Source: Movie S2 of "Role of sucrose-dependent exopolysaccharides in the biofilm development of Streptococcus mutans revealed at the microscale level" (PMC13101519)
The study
The authors grow the caries bacterium Streptococcus mutans (ATCC 25175, wild type and a gtfB deletion mutant) in flow cells and use cell tracking and fluorescent staining to ask what the exopolysaccharides it makes from sucrose (mainly glucans) do during biofilm development.

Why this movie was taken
It is part of the work on the mechanics of single cell chains that are not attached to a surface. It shows freely floating chains in BHI broth plus 1% sucrose; Movie S1 is the counterpart in BHI without sucrose. The strain is not named in the caption but is most likely wild type, as in the matching measurement, made after 15 h of cultivation. The image is grey and appears to be bright-field, with no fluorescent marker. The caption says "examples", so different chains may be shown. Frame interval is not given. The white scale bar has no printed length; it is about 5 µm if the stated camera pixel size (0.11 µm) applies.

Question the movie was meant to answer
What shapes do free-floating chains take in sucrose medium, and how much do they bend as they move?

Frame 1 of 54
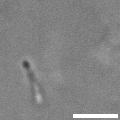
A short chain of *Streptococcus mutans* is floating free in sucrose broth, held together because daughter cells divide in parallel planes and stay joined by wall material at their poles. The species has no flagella, so a suspended chain moves only by thermal agitation and by any flow in the liquid. Those same random forces bend it, and the size of the bending reports how stiff the cells and their junctions are together.

Sucrose adds a second component. Secreted glucosyltransferases (GtfB, GtfC and GtfD) split it and link the glucose into glucans, some of them insoluble and retained on the cell surface. Such a coat could stiffen the junctions, glue neighbouring cells or fold a chain onto itself, or it could leave single-chain mechanics largely unchanged. Comparison with sucrose-free chains is meant to separate these possibilities; the polymer itself is unlabelled and not visible here.

At this moment the chain is almost straight and unclumped, roughly 4–5 µm long in projection if the bar is 5 µm, so probably a handful of cells, although individual cells are not resolved. Its contrast reverses from dark at one end to bright at the other, which suggests that it tilts through the focal plane and is really somewhat longer. One frame cannot show whether it is rigid.

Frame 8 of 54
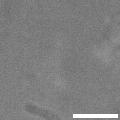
The chain tumbles and drifts as one connected unit, keeping an extended shape while its orientation swings widely from frame to frame. Whether this is thermal motion or flow cannot be settled without the frame interval. Thermal motion alone would probably need seconds between frames to turn a chain this long so far. I assume it is the same chain, since its length stays similar where the whole of it is visible; it now lies partly outside the field.

Bending is slight: the chain looks straight in some views and gently bowed in others, with no fold, hairpin or clumping. The bow could be elastic flexing at the junctions, or a fixed curve that looks straight when the chain rolls about its axis. Brighter segments separated by faint gaps probably mark cells or cell pairs. The projected length reaches about 6 µm, supporting the earlier inference of tilt. So far, sucrose-grown cells show no sign of glucan gluing the chain onto itself.

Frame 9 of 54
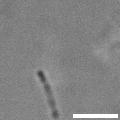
The chain has turned by roughly 45° and moved back fully into view, still extended and with its cells still joined. It now lies closer to the focal plane along its whole length, because all of it appears dark rather than reversing contrast. I take it to be the chain that was leaving the field, although one step with so large a change cannot prove this.

This is the clearest view so far of how it is built. A well-defined end segment, a slight constriction and further beaded segments fit a handful of elongated cocci joined pole to pole, about 0.7 µm wide and just over 5 µm long in total if the bar is 5 µm. The axis bends by only about 10°, mostly near the first constriction, which is where a junction would probably flex, but fixed misalignment from division would look the same. The outline shows no bulky material, though hydrated glucan could be present and invisible here.

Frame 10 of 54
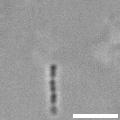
The chain turns by about 20° and comes into sharper focus, showing a row of four elongated units joined end to end. Each unit is about 1–1.4 µm long if the bar is 5 µm, with a clear constriction between neighbours. The first two have a faint waist, so they are probably cells partway through division or pairs just completing it. The chain would then hold more than four cells, though the waists are near the resolution limit.

Its length stays near 5.5 µm, supporting a single intact chain. The slight bend has almost gone; the second unit leans by only a few degrees, a small zigzag rather than a smooth arc. That could be a junction relaxing elastically, but the chain rolling about its axis would also hide a fixed bend. The narrow junctions are not visibly filled with material, so any glucan there is thin or too hydrated to give contrast.

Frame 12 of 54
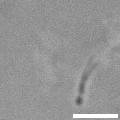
The chain stays nearly straight for one more step, then tilts strongly out of the focal plane and shows its clearest curve so far. One end remains compact and dark while the other fades, so the chain lies obliquely in the liquid. It is probably the same chain: its length is still about 5 µm if the bar is 5 µm, it drifted about 2 µm per step, and the compact end cell fits the short terminal unit seen earlier.

The fading end looks forked, but a branch is unlikely because none was visible before and these cocci divide into linear chains. The prongs are probably the two edges of defocused cells, perhaps smeared by motion.

Along the midline the axis turns by about 20°, with real uncertainty from the blurred end. Tilt alone would not curve a straight chain, so either the junctions flexed or rolling revealed a fixed bend. Even now the chain remains open and extended, a shallow bow rather than a fold.

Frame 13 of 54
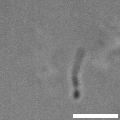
The chain keeps its curvature as it turns, which gives slight support to a lasting bend in its build over free flexing. It has rotated by about 15° and drifted about 1 µm if the bar is 5 µm, a smaller step than the last. Yet its axis still turns by roughly 20° toward the same side. A fixed misalignment between cells would do this, but so would a flexed junction that has not yet relaxed, and two frames cannot separate them.

The bend now looks more local, between the compact end cells and the fainter half, as expected if junctions rather than cell bodies set the shape. The end unit is joined by a narrow neck that survives the tumbling, so the cells remain physically linked there.

The far half is still out of focus, so the chain remains tilted, but it now ends as one blunt tip. This supports reading the earlier fork as defocus, not a branch.

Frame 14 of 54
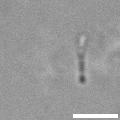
The chain looks straighter now, which weakens the slight case for a permanent bend. The dark half runs almost in line, and the axis turns by only about 10° toward the same side, much of that in the blurred far end. Either a flexed junction relaxed, or the chain rolled and hid a fixed bend. The chain hardly turned in the image plane (about 5°), but a roll about its own axis would not show that way.

The far cells now appear bright while the near end stays dark, so the chain probably tilts more steeply through the focal plane. Dark edges flare around a paler centre where the contrast reverses, which further supports reading the earlier fork as defocus.

The chain drifted nearly 2 µm (if the bar is 5 µm) with its end cell still aligned beyond the pale neck, so the cells moved together. Projected length remains above 5 µm, with no folding or clumping.

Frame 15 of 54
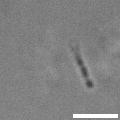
The chain swings about 20° in the image plane and keeps its cells in line, so it turns almost as a stiff rod. The end cell and the next two units share one axis within about 5°, and the fading far end departs by perhaps another 5°, within the uncertainty of its blur. The roughly 20° bend seen earlier is therefore nearly gone. Flexed junctions springing back would explain this, but a roll that turns a fixed bend toward the viewer would too.

The near cells are better resolved, with centres 1.1–1.5 µm apart if the bar is 5 µm and narrow necks between them, matching the earlier repeat. The chain probably tilts less steeply, because its far end has lost the bright core. Two faint edges persist there, again most likely defocus.

The chain's midpoint moved less than 1 µm, so this step was mainly rotation. No glucan-driven folding or clumping is evident.

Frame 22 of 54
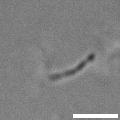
The chain bends as strongly as in any view so far, so the near-rod look of the last note was only one view of it. Nearly all of its turn, about 30°, sits at the middle junction, while the single end cell leans back by about 15°. The same junction turned about 30° to one side as the chain slid partly out of view, about 30° the other way two frames later, roughly 25° back two frames ago, and looked almost straight one frame ago.

Junctions flexing back and forth could do this, but each reversal of the middle turn also reverses the end cell's lean, in roughly the same proportion. A fixed zigzag rolling half a turn would do exactly that, passing through a straight view when seen edge-on, whereas independently flexing junctions would not keep step. A built-in misalignment therefore looks more likely than a soft middle junction.

The chain held its heading within about 35°, then swung nearly 70° in two frames without losing a cell. Its contour stays near 5.5–6 µm (if the bar is 5 µm), open and unfolded, so any glucan coat has neither locked it straight nor stuck it to itself.

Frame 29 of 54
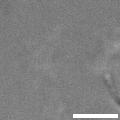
The chain bends to opposite sides at the same middle junction, then drifts partly out of view. It nearly straightened to about 12°, recovered a shallow arc, and one step later turned by about 30° the other way. That reversed bend remained two frames later at about 25°, while the cells stayed joined.

The repeated location and similar size on both sides favour a fixed misalignment, seen from opposite sides as the chain rolls. A slender chain meets far less drag rolling about its axis than turning end over end, so a large roll in one step is plausible. A softer junction flexing both ways still fits.

In the sharpest view, the two units farthest from the single end cell each show a waist, supporting dividing cells or new pairs; the unit beside the end cell is as long, but its waist is not resolved.

The chain has now swung about 100° since its shallow arc and tilted out of focus. The middle junction can no longer be judged, so the straighter visible part does not show relaxation.

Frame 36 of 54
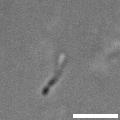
The chain keeps its cells joined as it returns fully into view, and it again bends to opposite sides at the middle junction. Once refocused, it carries a turn of about 25–30° there, so the straighter part seen last time did not show relaxation. Four frames later, it turns about 30° the other way, and it now retains roughly 20°, with its far cells tilted out of focus.

The single end cell leans back by 15–20° in each of these views and switches side together with the middle junction, so the two views are close to mirror images. This supports a fixed zigzag seen from both sides as the chain rolls. A soft junction flexing both ways would need no roll, but would also need its neighbour to flex in step.

The sharpest view shows three waisted units plus one single end cell, probably seven cells in about 5.5 µm if the bar is 5 µm, although one of the waists is barely resolved. The chain drifts back and forth while turning roughly 60°, which fits thermal motion better than steady flow. It remains open, with no folding or clumping that would suggest glucan gluing.

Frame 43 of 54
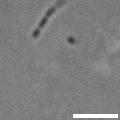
The chain and a newly arrived pair of cells wander independently, which strengthens the case for thermal motion. In the last step the chain moves nearly 3 µm one way and the pair a similar distance almost the opposite way, which uniform flow would not do. The pair is probably not a broken piece, because the chain kept all four units after it appeared. It shows two lobes, then one compact spot, so it probably turned nearly end-on; so short a body tumbles more easily than the chain.

The chain turned by about 30° at its middle junction, bent about 20° to the opposite side, bent back by about 30°, nearly straightened, and now arcs slightly as it leaves view. Through all of this the end cell's lean stays at about six-tenths of the middle turn and always on the opposite side, as one rigid zigzag would look from different roll angles. The third junction behaves differently: in the sharp views it is nearly straight when the middle is most bent and turns about 10° when the middle looks straight. Its bend therefore probably lies in another plane. A fixed, slightly twisted shape that rolls explains all three junctions, whereas independent flexing should break these proportions.

The two bodies never visibly touch, so glucan stickiness goes untested.

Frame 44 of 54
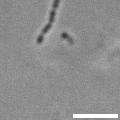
The chain kinks to the opposite side at its middle junction while its cells stay joined. In the last view it was a shallow arc, with the middle junction turned by only about 5–10° and the next one a little more. Now the second and third units meet at nearly 30° the other way, and the end cell leans back by about 18°, giving the same zigzag, at the same proportions, as in earlier kinked views. Such an exact return is what a fixed, slightly twisted chain would show after rolling; local flexing at a soft middle junction would also have to reset its neighbour each time. The far units are sharper, so the chain probably tilts less.

The compact spot has lengthened to about 1.7 µm (if the bar is 5 µm), with one dark lobe and one fading one. This supports a short body, probably a pair, that had been nearly end-on and now lies obliquely. The gap to the chain has roughly halved, to about 1.4 µm in projection, but without contact glucan stickiness remains untested.

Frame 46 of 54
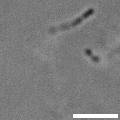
The chain swings about 40° while keeping its cells joined, and its middle junction stays bent to the same side instead of reversing. The turn there hardly changes, at about 25° in both steps, even as the single end cell and its neighbour fade out of focus. In the first step the end cell still leans back by about 15°, so the whole zigzag survives the rotation. A fixed shape that rolls little would look like this, and nothing here shows a flexed junction relaxing. The fading end cell shows that the chain tilts again at about 5.5 µm in projection.

The short body shrinks to one spot, then shows two lobes about 1.1 µm apart, supporting a joined pair that had turned nearly end-on. Both bodies drift the same way here, so weak flow could add to thermal motion. The pair then moves away without visible contact, leaving glucan stickiness untested.

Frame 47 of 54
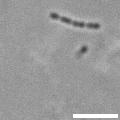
The chain swings about 40° with its cells joined, while its midpoint shifts only about 0.6 µm if the bar is 5 µm, so this step is mainly rotation. Its single end cell has come back into focus with the rest, so the chain now lies nearly flat. This gives a better view of its shape than the last, tilted one.

The bend stays on the same side but is gentler: just over 10° at the middle junction and a little under 10° at the next, a shallow arc instead of a kink. The end cell's lean has shrunk in proportion to the middle turn, while the next junction, nearly straight in the kinked views, has opened. A fixed, slightly twisted shape seen at another roll angle would trade one bend for the other in this way. Relaxation of a flexed middle junction would not by itself bend its neighbour.

The pair turns about 90° and tilts, faster than the chain as expected for a shorter body. It comes within about 2 µm in projection without contact.

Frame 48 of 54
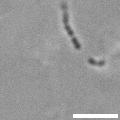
The chain's middle junction looks sharply bent again, at about 30° on the same side, while the next junction is almost straight. Over the last five frames the turn has stayed near 25°, dropped to just over 10° and returned without reversing. Projected length stays near 5.4 µm if the bar is 5 µm, so foreshortening probably explains little of this. The end cell's lean grows back with the middle turn as the arc at the next junction disappears, which fits a fixed, slightly twisted chain rocking about its own axis better than one soft junction. Reading the side assumes that the short end cell is the one now out of focus.

The chain turns about 60° with its midpoint moving only about 0.8 µm, so rotation again dominates.

The pair now lies flatter, its two lobes meeting in a shallow V of roughly 40°. This suggests that a single junction can be quite misaligned or flexible, although defocus may exaggerate the angle. It stays about 1.5 µm from the chain, so adhesion remains untested.

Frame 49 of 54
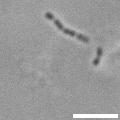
The chain turns roughly 35–40° with its bend almost unchanged, so over this step it behaves much like a rigid body. The second and third units still meet at about 25–30° toward the same side, and the next junction remains nearly straight. The short end cell is sharp again at the expected end, confirming the orientation assumed last time. It leans back by about 15°, restoring the zigzag seen five frames ago.

An elastic flexion in so short and stiff a chain would probably relax faster than the chain turns. The return and persistence of this shape therefore favour a built-in misalignment, perhaps with some flexing around it; the earlier 10° view could reflect either a roll or that flexing.

The chain's midpoint moves only about 0.5 µm if the bar is 5 µm. The pair turns about 80° and its V opens, by flexing or by a change of view. It stays over 1 µm away, so adhesion remains untested.

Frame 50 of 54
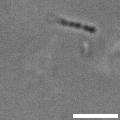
The chain straightens in view, and how it does so favours a bent shape that has rolled. Its third and fourth units stay sharp and keep their spacing, while the second looks shorter and the single end cell is reduced to a faint trace, assuming the chain kept its orientation. The turn at the middle junction falls from about 25–30° to under 10°, while the spacing across that junction shrinks slightly, as expected if one half now points partly out of the focal plane. A fixed bend turned toward or away from the viewer would look like this. A flexed junction that relaxed while the whole chain tilted remains possible, but would be expected to blur more gradually.

The chain moves about 1 µm if the bar is 5 µm. The other body, probably the same pair, has left focus: its contrast is reversed, with forked dark edges like those of the earlier defocused end. It overlaps nothing, and the depth difference makes the projected gap of about 1 µm a minimum, so adhesion remains untested.

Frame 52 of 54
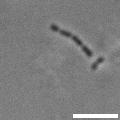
The chain comes out of its straight view bent to the opposite side, so the reversal passed through an edge-on view. As its single end cell returns to focus, the second and third units meet at about 30°, the end cell leans back by about 20° and the third junction is almost straight: nearly an exact mirror image of the zigzag seen before the straight view. The heading changed by only about 10° over this step. A chain with a built-in bend rolling about half a turn on its long axis explains all of this at once, whereas flexing would have to reverse two junctions by matching amounts.

One step later the middle turn falls to about 25° and the next junction bends slightly to the same side, giving a smoother arc. All four units stay sharp and the length remains near 5.8 µm (if the bar is 5 µm). A partial roll is enough to explain this, though modest flexing cannot be excluded.

The pair refocuses, then moves about 3 µm while the chain moves roughly 1.5 µm in a different direction, so no glucan tether is evident. It ends about 0.8 µm from the chain's tip, the closest approach noted so far, but a gap remains and adhesion is still untested.

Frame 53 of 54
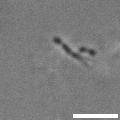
The chain's middle junction now bends the opposite way, by about 20–25°, while its overall heading changes by less than 5°. The turns at the neighbouring junctions also reverse or deepen, making a rough mirror image of the recent zigzag, and the single end cell stays at the same end. A chain with a built-in bend that rolled about half a turn on its long axis would look like this, with little change in heading. Flexing would need several junctions to change together, though it could still contribute. The last unit fades and the projected length drops to about 5 µm (if the bar is 5 µm), so the chain also tilts, making the turn at the third junction least certain.

The pair turns by about 60° and shifts nearly 2 µm, passing from beyond the chain's tip to its flank as the chain moves about 1.4 µm roughly the opposite way. The independent motion again gives no sign of a glucan tether. The projected gap narrows to about 0.3–0.4 µm, the closest yet, but contact is not visible.

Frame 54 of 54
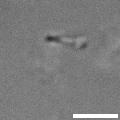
The chain now tilts steeply through the focal plane, continuing the tilt that began in the last step. The end that was sharp stays dark, while the half that was fading becomes a pale core between two diverging dark edges, as in earlier defocused views. The projected length drops to about 4.5 µm (if the bar is 5 µm), consistent with foreshortening. The chain has also turned roughly 30–35° in the image plane and shifted nearly 1.5 µm. The middle junction can no longer be judged, so the straighter look is not evidence of relaxation.

The pair is no longer separately visible. A dark spot beside the chain's far end may be the pair overlapping it at another depth, or a defocused edge of the chain itself. Attachment therefore cannot be claimed, and glucan adhesion ends the movie untested.

Overall, the chain stayed linked and open, and its modest bends look like one fixed, slightly twisted shape seen from different sides. In the sharp views its junctions changed sign and size in step, leaving no sign of flexing beyond a few degrees. Whether glucan contributes to this stiffness cannot be read from a chain seen only in sucrose.

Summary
*Streptococcus mutans* cells that stay joined at their poles after division form a short chain that tumbles freely in sucrose broth. Its steps, about 1.5 µm and 24° per frame on average (if the bar is 5 µm), show no net drift and have the ratio expected for a rod this size driven by heat. If the broth is as thin as water, frames are roughly 2–3 s apart. Throughout, probably one chain of about 5.5–6 µm kept all its cells. It tilted through focus at the start (frame 1), and by frame 10 it showed four units: three long ones and a single end cell. Its middle junction looked nearly straight at frames 10, 21 and 42, and turned about 30° to one side or the other at frames 16, 18, 22, 30, 35 and 40. A separate pair first appeared at frame 37 and wandered independently. The chain held one zigzag through frames 48–49, looked straight at frame 50, showed the mirror image at frame 51, and flipped back at frame 53. It ended steeply tilted (frame 54).

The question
This sucrose-grown chain takes open shapes, nearly straight, gently arced or slightly zigzag, never a hairpin, coil or clump. In projection, its middle junction turns by anything up to about 30° on either side, and never more. Most of this change is probably roll, not bending: when the middle turn shrinks or changes sign, the end cell's lean follows at about six-tenths of it on the opposite side, and the third junction opens by about 10° when the middle looks straight. One fixed, slightly twisted shape explains this, leaving flexing of at most a few degrees between sharp views. In the sucrose-free counterpart, Movie S1, a chain of about 7 µm looks more curved: the same tracing gives a typical turn of about 65° and up to about 90°, against about 25° here. That is one chain in each medium, of different lengths, and neither movie labels glucan. The contrast therefore fits stiffening or straightening by glucan, but does not show it.

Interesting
First, the bend seems built in, and sits mainly at the middle junction (frames 16–22, 30–41, 44–53). Division or septum splitting may have left those cells misaligned, or a glucan coat may have fixed a bend that formed earlier. I am fairly sure that the shape is nearly fixed, unsure of the cause. Three-dimensional tracking of wild-type and *gtfB*-mutant chains, with and without sucrose or a glucan-degrading enzyme, would separate these.

Second, the three long units look like dividing cells or new pairs, and the end unit like a single cell (frames 10, 31, 41, 51). The end cell may be at a different cycle stage, or its sister may have detached. The waist is clear in the third unit and only marginal in the others, so confidence is low to moderate. Membrane or fluorescent D-amino acid labelling, with time-lapse of growth, would test this.

Third, the pair passes within about 0.4 µm of the chain in projection (frame 53) without evident tethering. Their coats may be thin or weakly adhesive, but depth may have kept them apart, so confidence is low. Bringing wild-type and *gtfB*-mutant chains together with optical tweezers, with labelled glucan, would measure adhesion.

